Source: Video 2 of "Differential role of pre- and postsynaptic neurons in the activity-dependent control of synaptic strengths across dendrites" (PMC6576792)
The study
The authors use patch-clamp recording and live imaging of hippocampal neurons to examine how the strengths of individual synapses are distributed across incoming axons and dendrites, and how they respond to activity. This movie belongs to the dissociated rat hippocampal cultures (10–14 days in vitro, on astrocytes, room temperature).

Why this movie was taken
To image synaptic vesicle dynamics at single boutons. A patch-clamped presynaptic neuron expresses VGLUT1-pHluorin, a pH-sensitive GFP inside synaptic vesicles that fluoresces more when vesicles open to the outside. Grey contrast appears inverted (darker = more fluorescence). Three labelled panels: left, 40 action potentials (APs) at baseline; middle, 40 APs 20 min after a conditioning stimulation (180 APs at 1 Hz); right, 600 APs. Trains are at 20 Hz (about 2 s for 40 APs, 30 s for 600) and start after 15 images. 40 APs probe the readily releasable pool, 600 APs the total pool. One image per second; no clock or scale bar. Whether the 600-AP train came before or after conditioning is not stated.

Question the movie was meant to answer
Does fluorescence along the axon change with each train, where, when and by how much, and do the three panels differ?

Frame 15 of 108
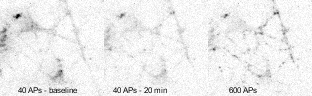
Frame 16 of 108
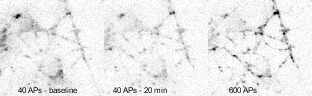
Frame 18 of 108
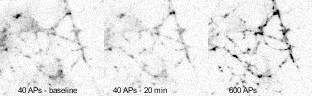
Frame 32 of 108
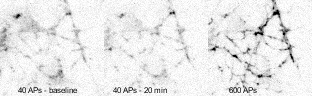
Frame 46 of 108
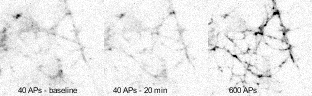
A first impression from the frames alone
Three oddities of the 600-AP time course could share one cause: spikes delivered faster, or images spaced further apart, than stated. In the frames, the 600-AP signal after the first two images of rise is already about twice the full 40-AP plateau. It crests around frames 21-25 rather than near the nominal train end, and its slope does not change around frame 45. The notes explain these separately, by stronger release per spike, vesicle depletion and spike failure. As inference, a higher spike rate or a longer image interval in this recording would put more spikes into each early image and move the train end toward the crest, explaining all three. If the interval were longer, real recovery would be even slower than it looks. The biological alternative is facilitated or potentiated release early in the train, followed by rapid depletion. The choice decides whether the peak measures the total recycling pool.

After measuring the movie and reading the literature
Long train starts too fast, peaks early
In one recorded nerve cell, terminals brightened about twice as fast during the one long spike train as during the two short ones and stopped brightening within about ten images; the early peak is known behaviour, but the fast start means spike delivery, image timing or the state of the terminals differed, and the movie cannot say which.

No test of cause could be run: there are no spike records, timestamps or repeat cells. What follows is one field, apparently one neuron, with one long and two short trains.

The observation stands. By frame 16, when at most about 40 spikes at 20 Hz can have passed, the 600-spike signal exceeds the mean 40-spike plateau in 37 of 37 unclipped sites, though it is at least 1.5 times larger in only 29. The pooled ratio is 1.84, interval 1.69-2.01. Comparing the steepest two-image rises, the excess is 2.05 over the 20-minute recording but only 1.53 over baseline. The crest falls at a median of frame 23, before frame 30 in 32 of 37 sites. Fractional decline is the same either side of frame 45, nominal train end, with tau about 70 frames; including clipped sites reveals a small steepening.

Display gain, drift and clipping do not explain this.

The early slope is the informative part. A true 20 Hz train begins identically whatever its length, so in-train facilitation or pool size cannot separate the recordings (inference). A joint model with one release-per-spike curve rejects equal timing and prefers 2.5-3 times as many spikes per image in the long recording. That places train end at frames 24.5-26.5, near the crest. This supports the first reader's single-cause idea more than my first analysis did, and I raise it to about 30%. It is not proven: the best fit still misfits, the pure exponential begins by frame 22, and more release per spike would mimic more spikes. Site ratios also scatter more than rough noise predicts, which a common timing error would not produce.

Of the two timing versions, a longer interval is the weaker. Onset is near frame 14.5, against 14.7 and 15.0 in the short trains, leaving almost no room unless stimulation was triggered by image count. A state change before the long train remains possible; static brightness suggests it was recorded last.

The early crest alone is ordinary: VGLUT1-pHluorin loses half its peak during sustained stimulation in PMC9355605. Only the unequal early slope is left as new, and a protocol difference is its likeliest source.

The source paper plots only 40-spike pHluorin data; 600 spikes appear only in the legend. Its plotted results are therefore untouched. The 600-spike peak should not be read as the total pool until drive is verified and retrieval blocked.

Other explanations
1. The first reader's single cause, all three oddities from timing: ~30% (within the 60%). My follow-up test went in its favour: a factor of 2.5-3 puts train end at frames 24.5-26.5, close to the 21-25 crest. Against: the decay is already one exponential from frame 22. Not refuted.
 1a. Higher spike rate or doublets: ~20%.
 1b. Longer interval in this recording: ~10%. Onset is ~14.5 against ~14.7 and ~15.0 in the 40-AP trains, so a clock-timed stimulus leaves almost no room for it; a frame-counted stimulus would not show it. Decay would stretch to 170-210 s.
2. Same wrong timing in all three recordings: <5%. Joint fits with a shared factor are poor (chi2 280, 183, 112 at 1.5, 2, 2.4), and the 20-min rise needs about 1.5-2.5 images, as stated for 2 s. Against me: the baseline rise alone fits 0.5-2 images equally well.
3. Terminals potentiated before the 600-AP train: ~30%. Static brightness continues from the 20-min trace (30.2 to 29.8), so it was probably recorded last. Against: the 20-min response is barely larger than baseline.
4. A missed image or extra spikes only between frames 15 and 16: ~10%. Increments 12.5, 22.2, 10.7, 11.0; a smooth curve leaves one -1.9 residual against noise 0.8.
5. For crest and decay: depletion with ongoing retrieval versus a train that ended or failed early cannot be separated.
6. Display gain, clipping, focus, drift: <3%.

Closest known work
Nearest: PMC9355605 (opened, passages): VGLUT1-pHluorin in cultured rat hippocampal boutons falls 52% from peak during 60 s at 40 Hz, then decays with tau 29 s. Same: peak well before train end. Differs: 40 Hz, no short-train comparison at the same boutons, faster decay. What is left here is only the unequal early slope between 600-AP and 40-AP recordings.
PMC5801418 (opened, passages): lipid pH tracer, 50, 200 and 600 APs at 20 Hz; amplitude grows and saturates; RRP said to be depleted by 40-50 APs. Same stimuli, different probe; no early-slope mismatch in the passages read.
PMC4117485 (opened, passages): 50-400 APs at 20 Hz; models release as proportional to spike frequency, the assumption the mismatch breaks.
PMC5820996 (opened, passages): mossy-fibre spikes depress in 20 Hz trains; bears only on spike failure.
PMC3542534 (opened, passages): bouton variability in RRP and release probability; no 600-AP train in passages read.
PMC3457933 (opened, search words not matched): nothing usable.

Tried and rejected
Different display gain: rejected. Clipping creating the crest: unclipped sites crest equally early. New axons recruited: only 2 of 51 sites had weak 40-AP responses, though sites never reaching the mask were not searched. Equal timing with one release curve: rejected. My own first claim that rise and crest need clearly different timing factors (2.4 against ~4): withdrawn after the joint fit gave 2.5-3. My first claim that the 600-AP onset was clearly earlier than both 40-AP onsets: withdrawn; it matches the 20-min onset within ~0.2-0.3 frame. Bleaching as a clock: not usable (inference). S1 as proof of wrong timing: other assay. Could not be run: spike record, timestamps, bafilomycin, repeat cells.

